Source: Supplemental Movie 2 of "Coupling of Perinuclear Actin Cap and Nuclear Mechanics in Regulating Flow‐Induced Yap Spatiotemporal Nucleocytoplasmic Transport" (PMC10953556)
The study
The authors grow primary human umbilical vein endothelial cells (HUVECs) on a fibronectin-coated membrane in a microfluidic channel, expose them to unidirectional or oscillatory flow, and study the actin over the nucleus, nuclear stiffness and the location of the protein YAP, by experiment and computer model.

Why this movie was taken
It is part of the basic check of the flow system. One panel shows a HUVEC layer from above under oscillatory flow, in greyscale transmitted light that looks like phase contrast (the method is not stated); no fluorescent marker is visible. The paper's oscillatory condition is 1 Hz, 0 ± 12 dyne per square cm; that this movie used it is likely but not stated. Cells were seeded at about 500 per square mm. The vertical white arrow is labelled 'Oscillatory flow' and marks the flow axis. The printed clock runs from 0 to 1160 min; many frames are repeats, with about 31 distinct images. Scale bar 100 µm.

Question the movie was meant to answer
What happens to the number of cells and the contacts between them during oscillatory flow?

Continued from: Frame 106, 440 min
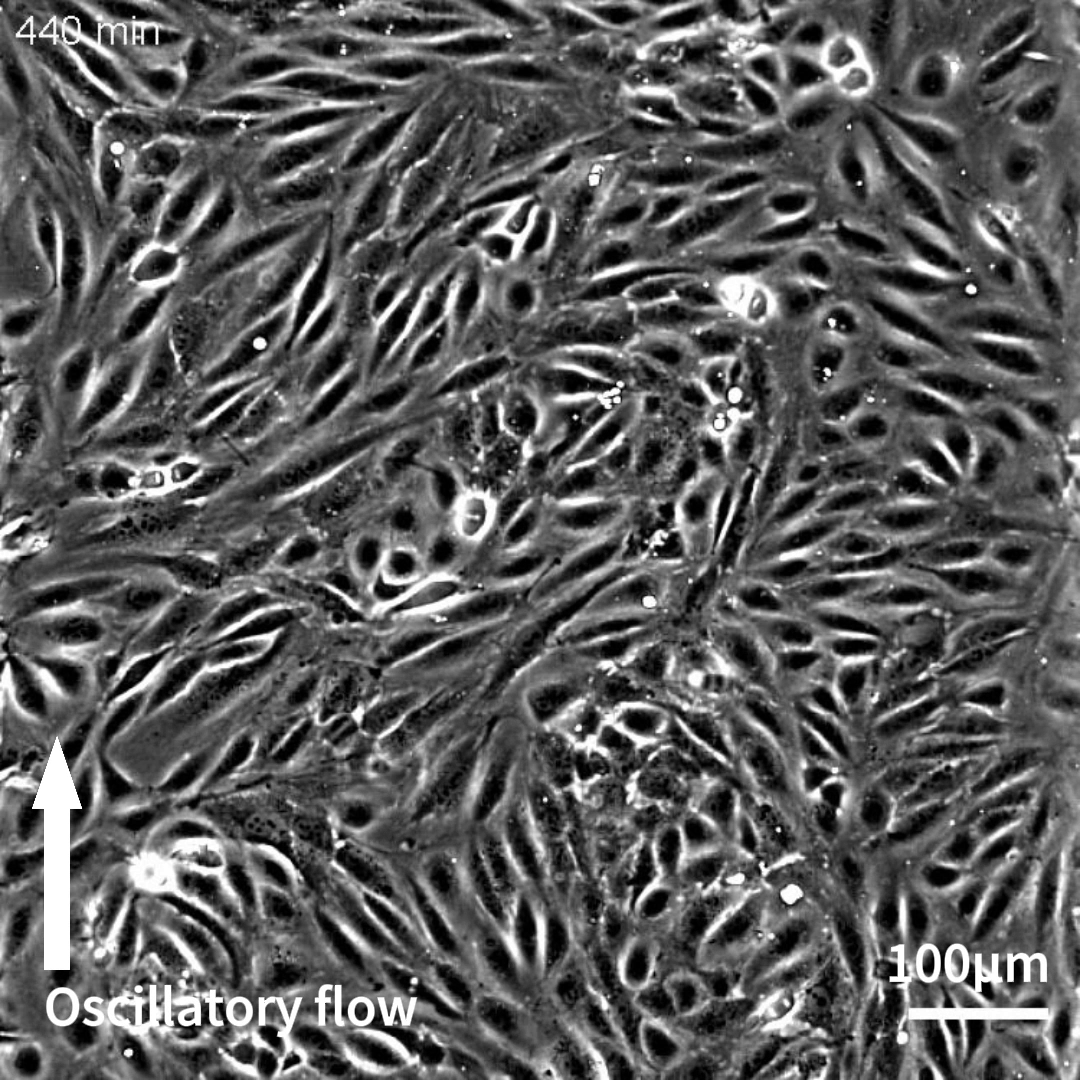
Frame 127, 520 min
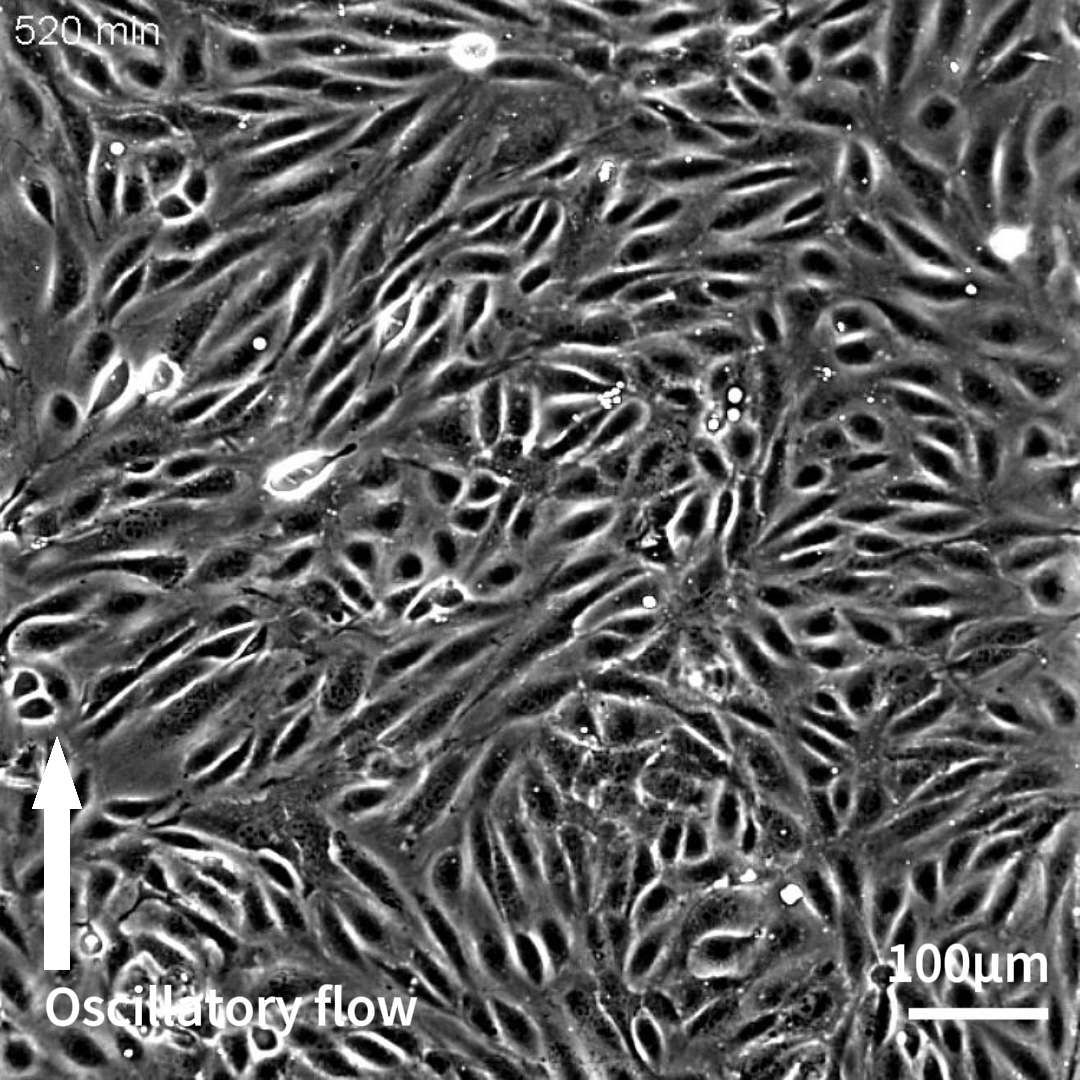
Cell division is frequent in this interval, and several cells show the whole sequence. Below the tight cluster, a bright-edged spindle rounded into a sphere by 480 min and has given compact, re-spreading cells by 520 min. The barred oval beside the cluster became compact cells by 480 min, confirming it as mitotic. Left of centre, a long flat cell thickened into a spindle and is now a bright oval with two parallel internal bars, probably separating chromosome sets in anaphase. Its long process remains, so rounding was incomplete and probably kept some attachment to its surroundings. Despite these births the sheet is no denser than at the start.

The earlier round pairs near the top right and right of centre have flattened among neighbours, with no lasting gap. The lower-left ball has gone without an obvious daughter pair, so loss to the flow is plausible. A bright ball at the upper right has persisted since 480 min; mitosis or death is possible.

The smooth area at the left has lost its sharp edge, favouring a lamella over bare membrane. Neighbouring cells now lie more nearly parallel to one another than at the start, but the patches still do not align with flow.

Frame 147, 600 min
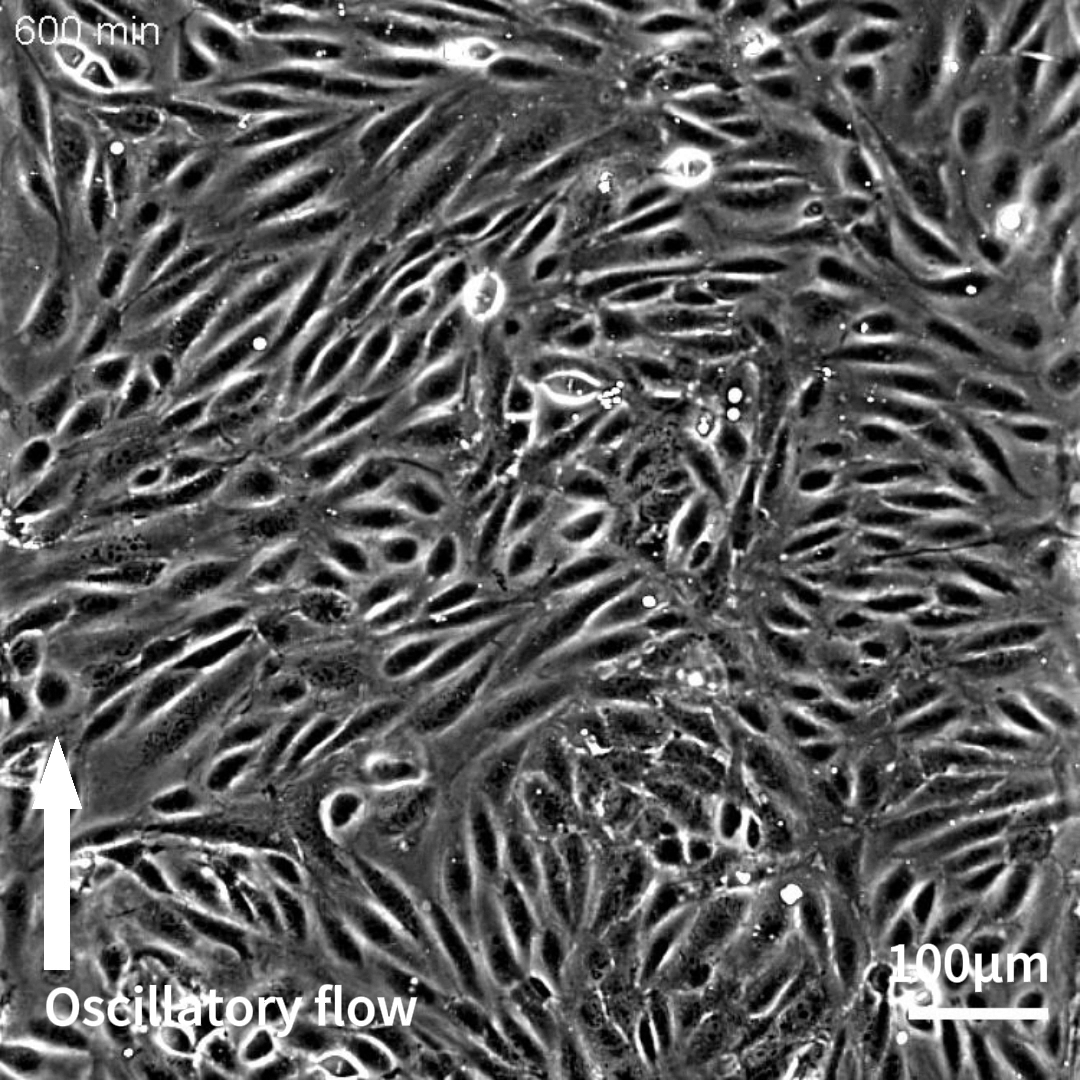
Mitosis continues, and the anaphase reading holds: the double-barred oval left of centre became compact cells by 560 min and had largely spread by 600 min. So the sheet takes back a dividing cell's daughters within about 80 min, probably as they rebuild integrin adhesions and junctions. Near the left edge, a bright spindle and a rounded cell gave a cluster of about four compact cells by 560 min, which is now loosening and flattening, so both probably divided.

New barred ovals above the centre suggest chromosomes aligning or separating, and a bright-edged, partitioned body at the upper left is probably in late division. The upper-right ball has persisted for about 120 min and shrunk, without a clear daughter pair, which makes death or detachment more likely than ordinary mitosis.

Contacts still look continuous around these sites. The cells are beginning to turn across the flow: about 45% of the sheet now lies within 30° of perpendicular, against 39% at 40 min, and about 20% lies within 30° of the flow axis, against 24%. Crowding that spreads an existing bias from neighbour to neighbour could do this, and so could a response to the reversing shear; the movie does not separate them.

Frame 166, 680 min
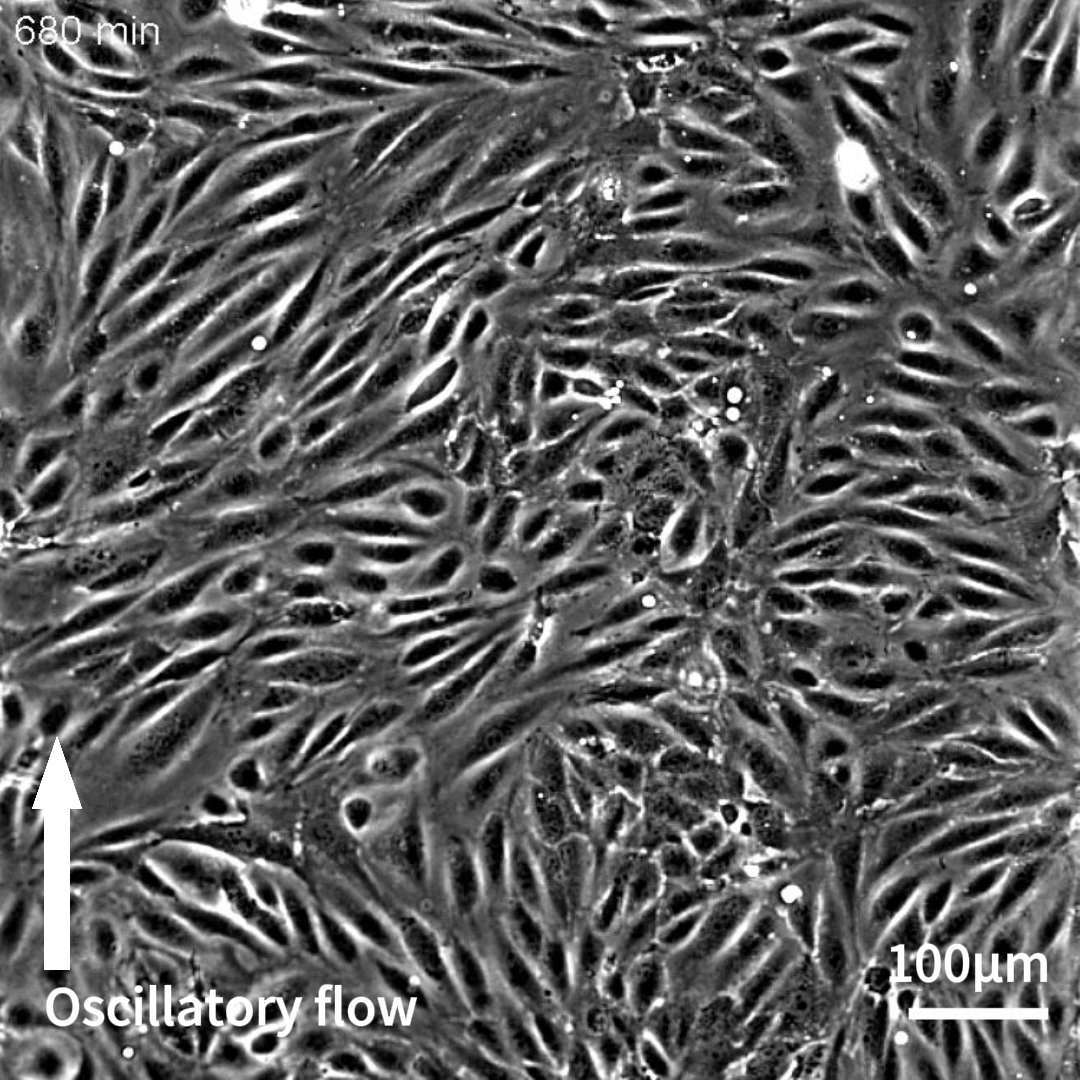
Mitosis keeps renewing the sheet: all three barred cells above the centre divided. By 640 min, each had given two compact cells. The uppermost pair has now flattened among neighbours, and the round one's daughters have lost their bright rims. The third, which kept a spindle outline, has left a still-compact pair, so daughters re-spread at different rates. At the upper left, the partitioned body has also flattened.

My death or detachment reading for the upper-right ball is weaker, because a bright-edged, divided-looking oval now occupies its site; late division remains possible. Nearby, another cell had rounded by 640 min and is now intensely bright, either still in mitosis or lifting and dying.

Bright, scalloped borders are clearer among the small cells in the centre and below it, probably where lamellae ruffle or overlap. Contacts look continuous there, but ragged bright material at the right edge leaves coverage uncertain. The turn across the flow continues slowly, most clearly in the broad band of spindle cells running through the middle of the sheet, while the fan below the centre keeps nearer the flow axis.

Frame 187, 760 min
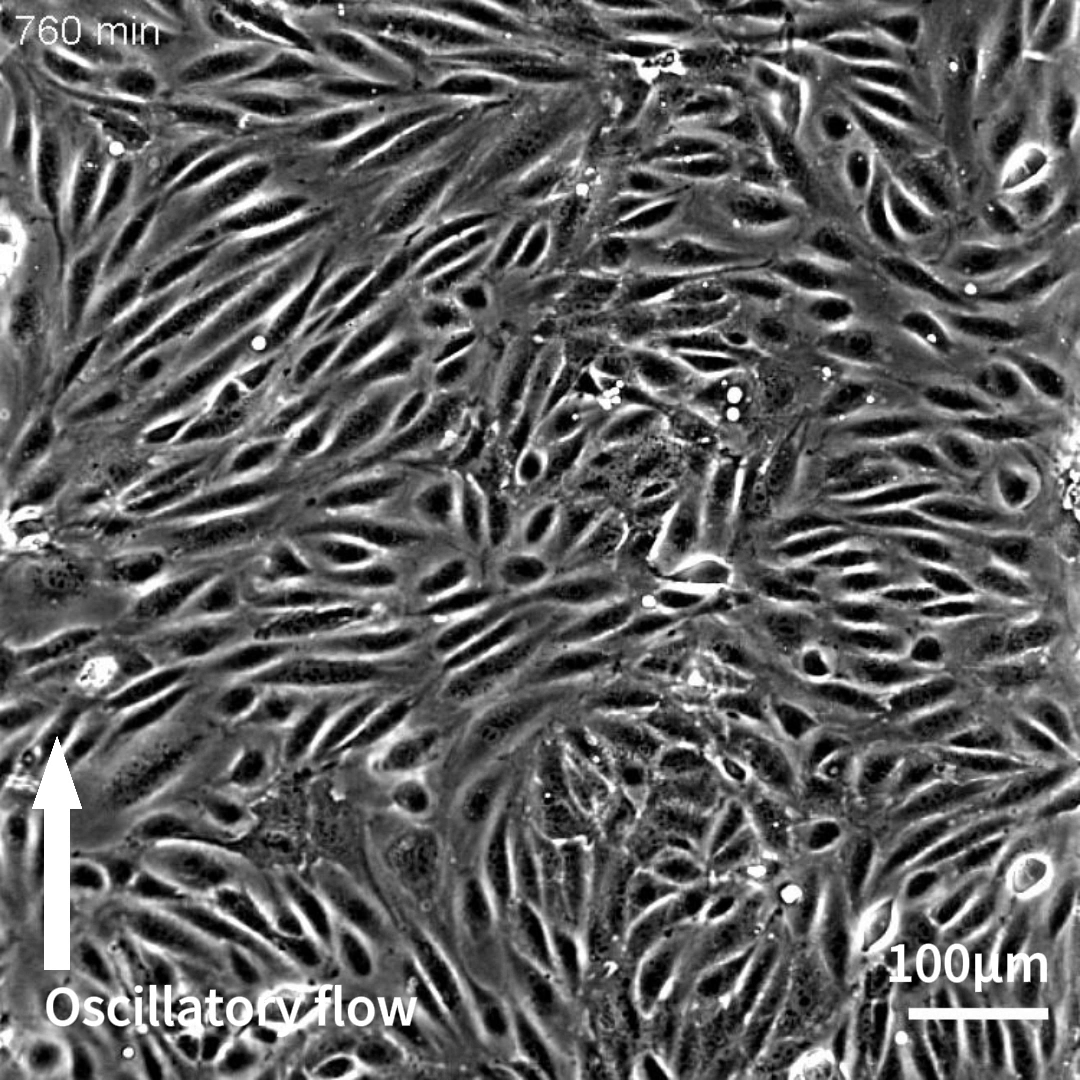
Mitosis still feeds cells into the sheet, and neighbours take them in quickly. The intensely bright cell at the upper right had given way by 720 min to compact, bright-edged cells that have now elongated, so division fits better than the death I left open. The divided-looking oval beside it also resolved by 720 min into two compact cells lying side by side, which favours late division there. The barred oval now in that neighbourhood is a different cell: a spindle next to the pair has shortened and rounded within 40 min and is probably in mitosis.

Right of centre, a bright sphere appeared at 720 min, and beside its site there is now a bright-edged, elongated body with no division line. This could be the same cell, still in mitosis or re-spreading, or a neighbour that became exposed when a loose cell left.

A rough, bright clump has appeared among the spindle cells at the left, with no precursor visible 40 min earlier. It may be a dying, blebbing cell or material delivered by the flow. New bright-edged ovals at the lower right suggest further rounding.

No new gap is evident around these cells; coverage beneath the ragged right-edge material stays uncertain. About half of the sheet now lies within 30° of perpendicular to the flow, and a fifth within 30° of its axis, so the turn across the flow is no longer confined to a few patches.

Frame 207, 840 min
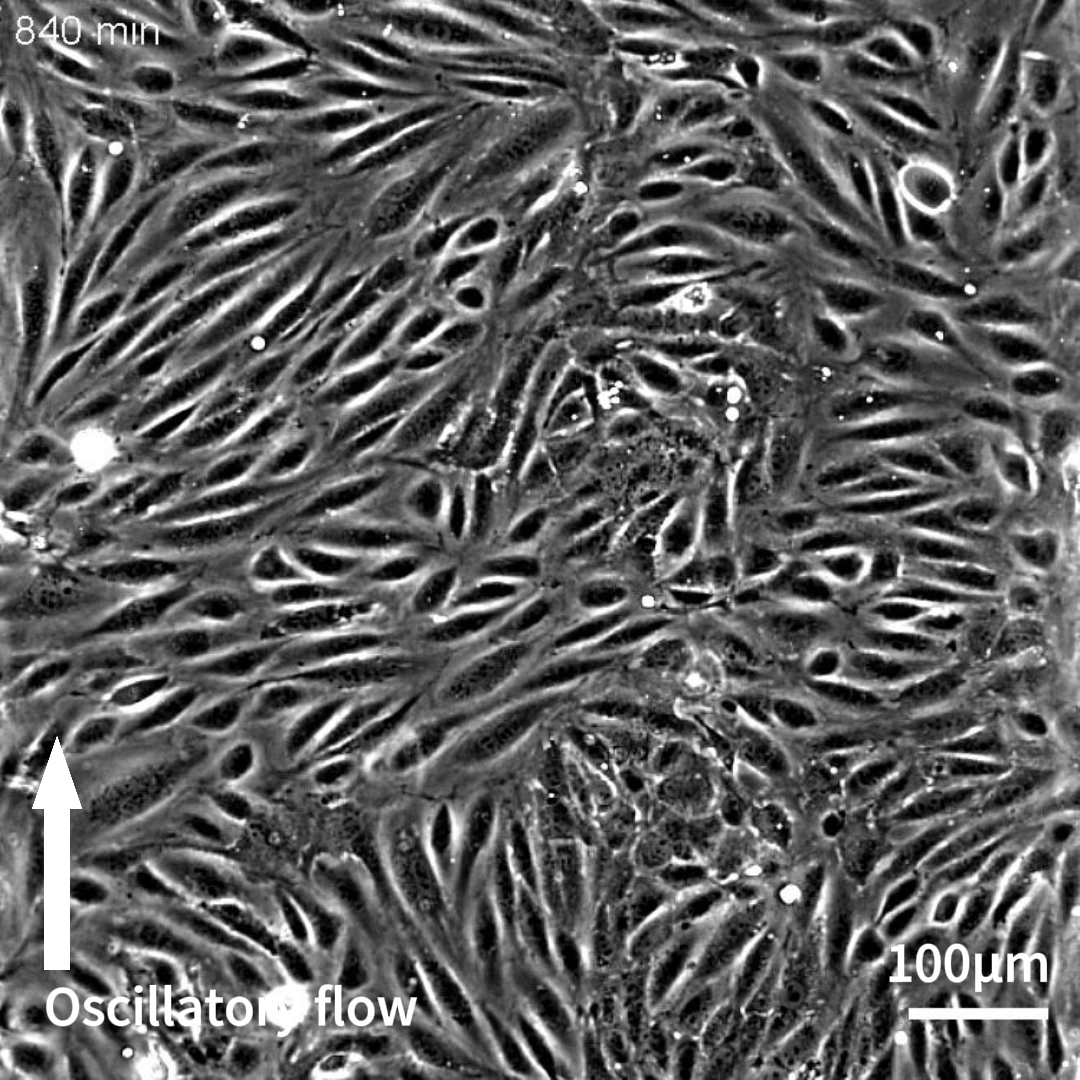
Mitosis continues within the closed sheet, and the barred oval at the upper right proves to have been dividing. It had become a compact pair with a bright seam by 800 min, and the pair has since lengthened and lost its bright rims. In the lower right, the angular oval gave a small bright-edged group by 800 min that is now settling among neighbours. The elongated body right of centre became a bright-rimmed pair by 800 min, so it divided after 760 min, and its daughters are now flattening. Beside the upper-right pair, another cell has rounded within 40 min and is probably entering mitosis.

The rough clump at the left had gone by 800 min, leaving covered ground, so a shed cell or passing debris is likely. A very bright ball further up and a granular body above the centre are new; death, attachment from the flow or, for the ball, mitosis are all possible.

Cell bodies now show beside the shrinking right-edge material, which favours coverage there. The across-flow order holds at about half of the sheet; in the band through the middle about four fifths lies within 30° of perpendicular, while the fan below the centre lies mostly along the flow.

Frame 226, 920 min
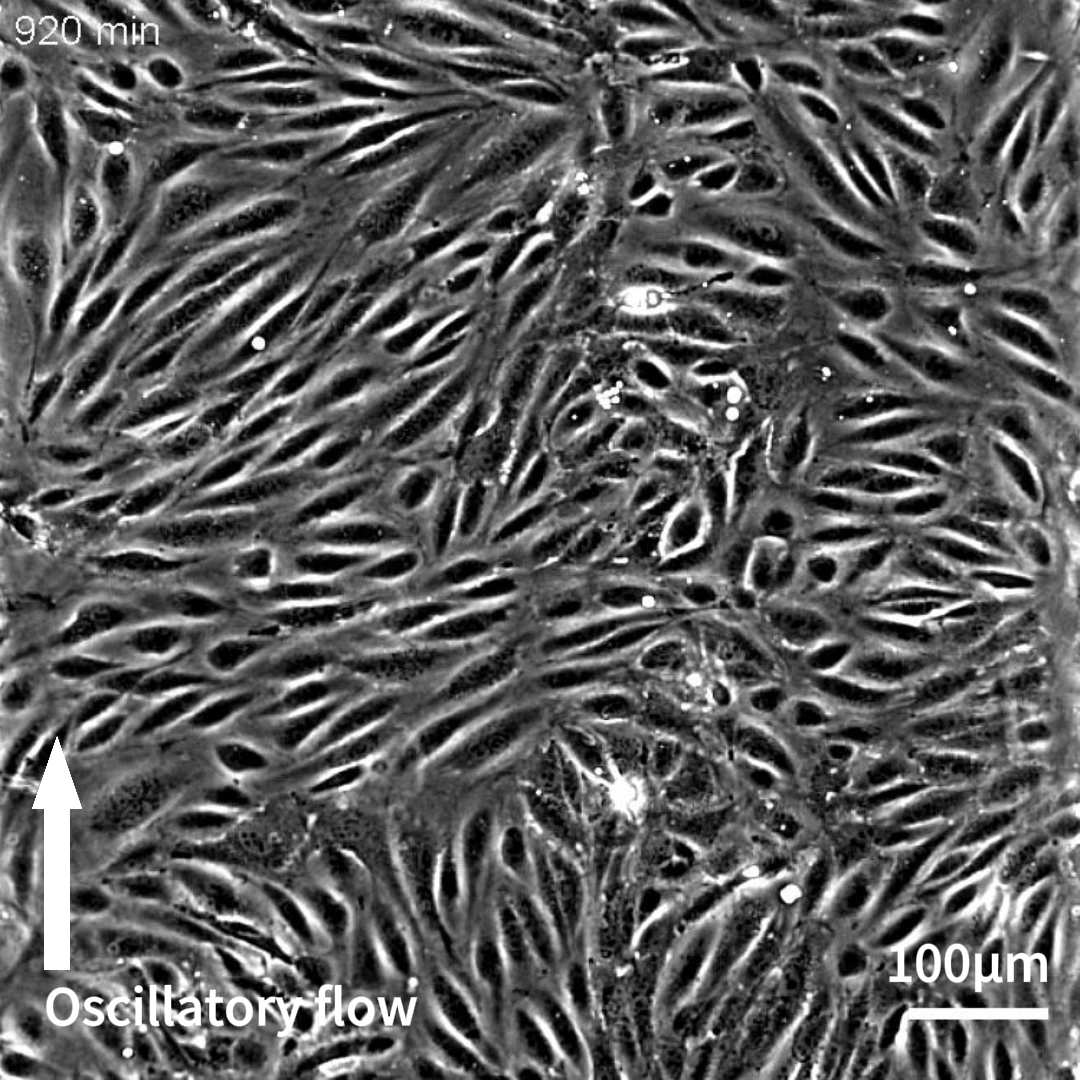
Division and clearance continue together while the sheet stays closed. The cell that had rounded at the upper right had become compact, dark cells by 880 min, which are now flattening among their neighbours, so the mitosis reading holds. Above the centre, a close pair with a bright seam between them is probably a recent division. Below the centre, a cell that had rounded by 880 min is now intensely bright with short spikes. Retraction fibres on a mitotic cell would explain this, but so would blebbing and death.

The very bright ball at the left had gone by 880 min without a clear daughter pair, so loss to the flow is plausible, though small cells there leave division possible. A rough clump in the centre came and went within 80 min, leaving small, distinct cells; it was probably shed material or a dying cell lying over the sheet.

No lasting bare patch marks these sites. After about 15 hours half of the sheet lies within 30° of perpendicular to the flow and less than a fifth within 30° of its axis. The sheet is therefore gaining order, but across the reversing flow rather than along it.

